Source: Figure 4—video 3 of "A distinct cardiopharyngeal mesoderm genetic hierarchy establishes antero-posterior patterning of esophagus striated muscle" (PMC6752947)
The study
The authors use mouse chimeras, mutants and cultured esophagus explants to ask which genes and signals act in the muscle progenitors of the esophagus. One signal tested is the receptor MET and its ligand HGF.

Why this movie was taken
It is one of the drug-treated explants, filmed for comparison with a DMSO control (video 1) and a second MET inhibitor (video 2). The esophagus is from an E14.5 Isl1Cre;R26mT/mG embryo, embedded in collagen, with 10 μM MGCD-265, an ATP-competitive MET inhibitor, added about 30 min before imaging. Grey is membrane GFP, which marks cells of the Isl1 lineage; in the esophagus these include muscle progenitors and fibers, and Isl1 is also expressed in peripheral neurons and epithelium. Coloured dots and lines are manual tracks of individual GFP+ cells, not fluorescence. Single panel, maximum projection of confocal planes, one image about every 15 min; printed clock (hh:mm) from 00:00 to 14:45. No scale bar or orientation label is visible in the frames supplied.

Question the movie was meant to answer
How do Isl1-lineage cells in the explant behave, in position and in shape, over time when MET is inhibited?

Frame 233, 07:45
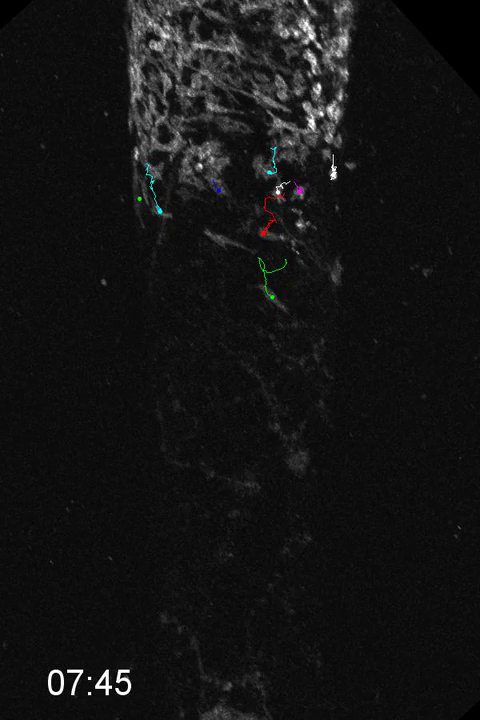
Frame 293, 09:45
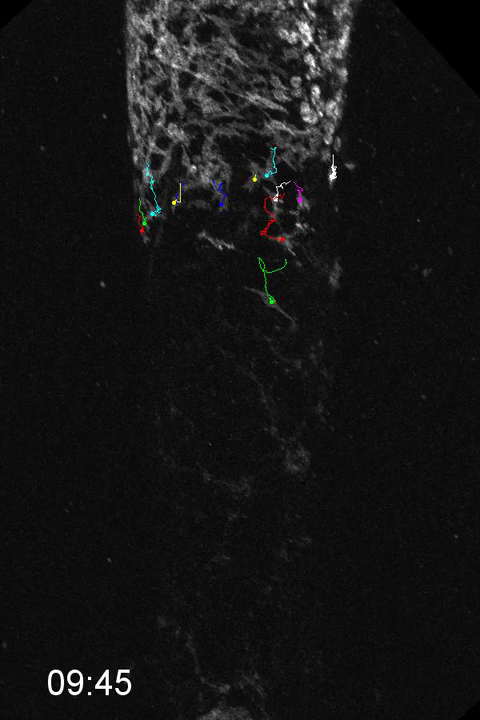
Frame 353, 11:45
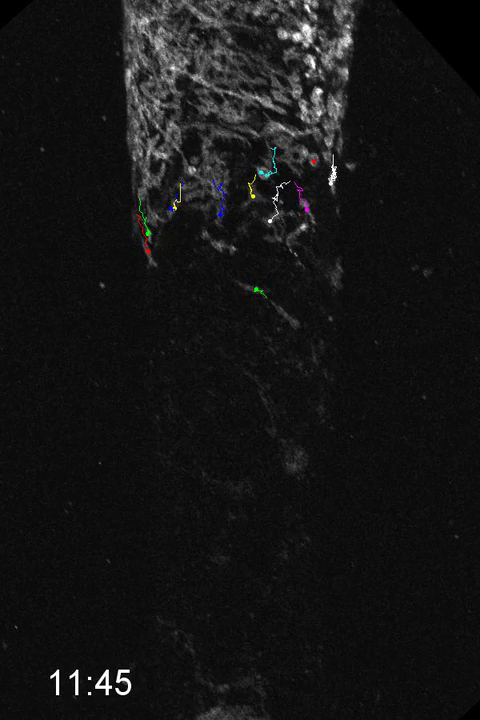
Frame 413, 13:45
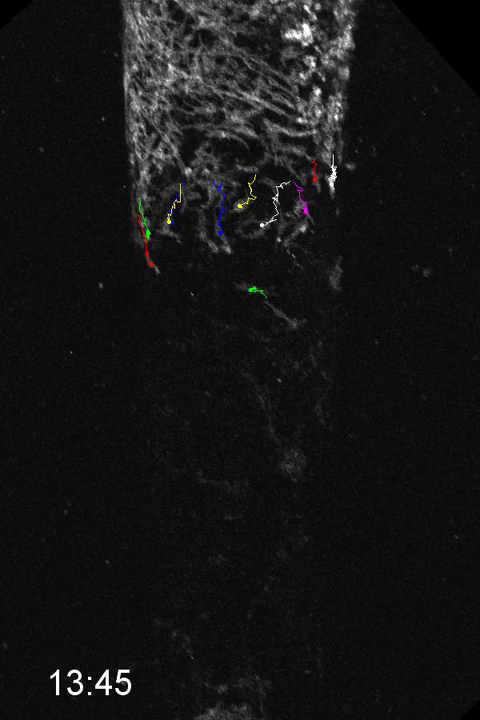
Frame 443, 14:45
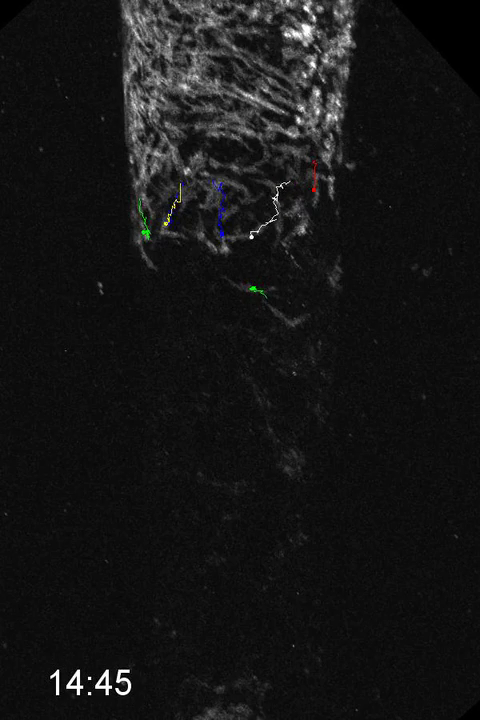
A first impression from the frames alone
The round-cell population reorganizes into oblique or transverse strands while the advance stays small. Seen: mostly round cells become a meshwork in the first hours, then increasingly long slender profiles; by 11:45-14:45 many run obliquely or across the organ, whereas those at one margin stay longitudinal. The explant's labelled part also looks slightly broader late than at the start. Known: esophageal muscle eventually forms ordered layers, and myogenic cells align with neighbours, matrix and strain. Inference: this may be early differentiation and alignment, circumferential guidance by underlying smooth muscle, or passive alignment as the explant flattens and widens. Progenitors kept from dispersing might also be more likely to differentiate in place, which would link reduced migration to fate.

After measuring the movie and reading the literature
Slowed gullet muscle cells form slanted fibres
In two cultured embryonic mouse gullets with the MET signal blocked, muscle-forming cells behind the front lengthen over hours into slanted strands; the paper already shows and explains these fibres but does not measure their direction, and one untreated gullet is not enough to say the drug causes the alignment.

What cannot be tested comes first. These are one-channel projections of one explant per condition, so drug dependence, differentiation, fusion and the guiding cue are not tested here. I also did not follow the same cells from round to elongated.

What is seen: in this MGCD-265-treated esophagus the cells behind the front begin as a mixture of round and short elongated cells. From about 7 h, long slender strands running obliquely or across the organ dominate the middle. In the pooled central zone, oriented signal more than 45 degrees from the long axis rises from 57% to 81%, and order dips to 0.51 at 5-7 h before reaching 0.76; blur and noise do not remove the rise. The margins stay mainly longitudinal, partly as geometry would give. Round clusters persist at the right margin.

Pooled order rises in 2 of 2 inhibitor movies (0.47 to 0.87 with PF-0417903) and 0 of 1 control (0.60 to 0.55), but the control is mostly transverse from the start. Finer tiles weaken this contrast: order rises clearly in 3 of 6 main tiles and falls in the 2 most anterior ones, while 4 of 6 control tiles rise. The strong, uniform case is PF, with 4 of 4 younger-zone tiles rising. Normal maturation therefore remains a serious rival, and oblique fibres are present in control embryos and the control static explant.

The main explant widens 8-10%, PF about 11-13%, the control about 5-10%. Widening and order rank alike, but uniform stretch would need roughly a twofold change in proportions to rotate strands from 44 to 63 degrees. Passive flattening is unlikely as the main cause; local strain is unmeasured. Axial tension from the glued ends predicts the opposite direction in the centre.

The best reading is that progenitors held back by MET inhibition form fibres near where they stand. This is the authors' own: Figure 4C,D arrows mark these fibres in these movies, the text says they appear rapidly where cells are denser, and Met mutants have twice the share of Myogenin-positive cells. Guidance by a direction already present in the wall is inference: the older PF zone starts oblique, but it also rotates later (-43 to -52 degrees). The smooth-muscle scaffold idea is already in print, and ordering of gut neural crest has been filmed. In adult satellite cells MET loss left differentiation unchanged.

Only the measured orientation and its time course are additional, and modest. Markers, smooth-muscle imaging and more, density-matched explants would decide the cue.

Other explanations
1. Passive alignment by widening: about 8% as main cause, about 35% as a minor contributor. For: the explant that widens most (PF, about 11-13% at rows 50-200) gains most order, main is next (8-10%), the control widens about 5-10% at rows 100-150; only three explants. Against: rotation from -44 to -63 deg by uniform stretch needs a width/length ratio of about 2.0; the main measurements allow at most about 1.15, or roughly 48 deg. The younger PF zone would need about 2.2. At row 100 in main, 10 of 17 px of widening precede 2.75 h, but order rises after 7 h. Local strain untested.
2. Tension as an active cue: about 15%. Both ends are glued; simple axial tension predicts longitudinal strands, which fits the margins but not the centre.
3. Projection geometry: about 35% contribution to the margin/centre contrast; does not explain change with time.
4. Crowding/self-alignment without differentiation: about 25%; untested.
5. Normal maturation independent of the drug: about 40%. For: 4 of 6 control tiles rise and oblique fibres occur in untreated tissue. Against: pooled control order does not rise.
6. Image artefact: below 5%; blur and noise tests keep the effect and single strands are visible.
7. Off-target drug effect: about 10%; two inhibitors and Met mutants agree on more fibres.

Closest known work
Nearest: PMC6752947 (source, opened): same movies, same fibres, arrowed and read as early differentiation. Left as new: only the measured orientation and its time course, in one explant per condition.
PMC4976477 (opened): review proposing elongated smooth muscle cells as scaffold for esophageal striated fibres, outer layer converting first; no live orientation data in the passages read.
PMC8222382 (opened): neural crest cells in cultured E14.5 mouse jejunum go from isotropic to circumferential order, attributed to smooth-muscle-associated matrix; nearest live analogue, other cell type and organ.
PMC10224984 (opened): round myoblast clusters elongate and align under tension from cartilage; similar shape sequence, different cue and muscles.
PMC3834319 (opened): MET loss in adult satellite cells slows migration, leaves differentiation unchanged and impairs fusion; same motility effect, counts against generalising the differentiation claim.

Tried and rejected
First orientation script gave no output; rerun in checks. An inhibitor-specific gain in order was my first reading; it holds for pooled zones but not at tile level (main 3 of 6 clear rises, control 4 of 6), so it was weakened. Passive stretch as main cause rejected by size, though widening and order rank alike across three explants. Fixed handedness dropped; the search for esophageal muscle handedness found nothing relevant. Blur and noise tests did not abolish the pooled rise. Whole-field phase correlation (-24.6, 13.2 px in main) not used because the field is dim. Some edge estimates failed where signal is patchy and were not used. Cell identity, fusion and same-cell shape change were not tested.

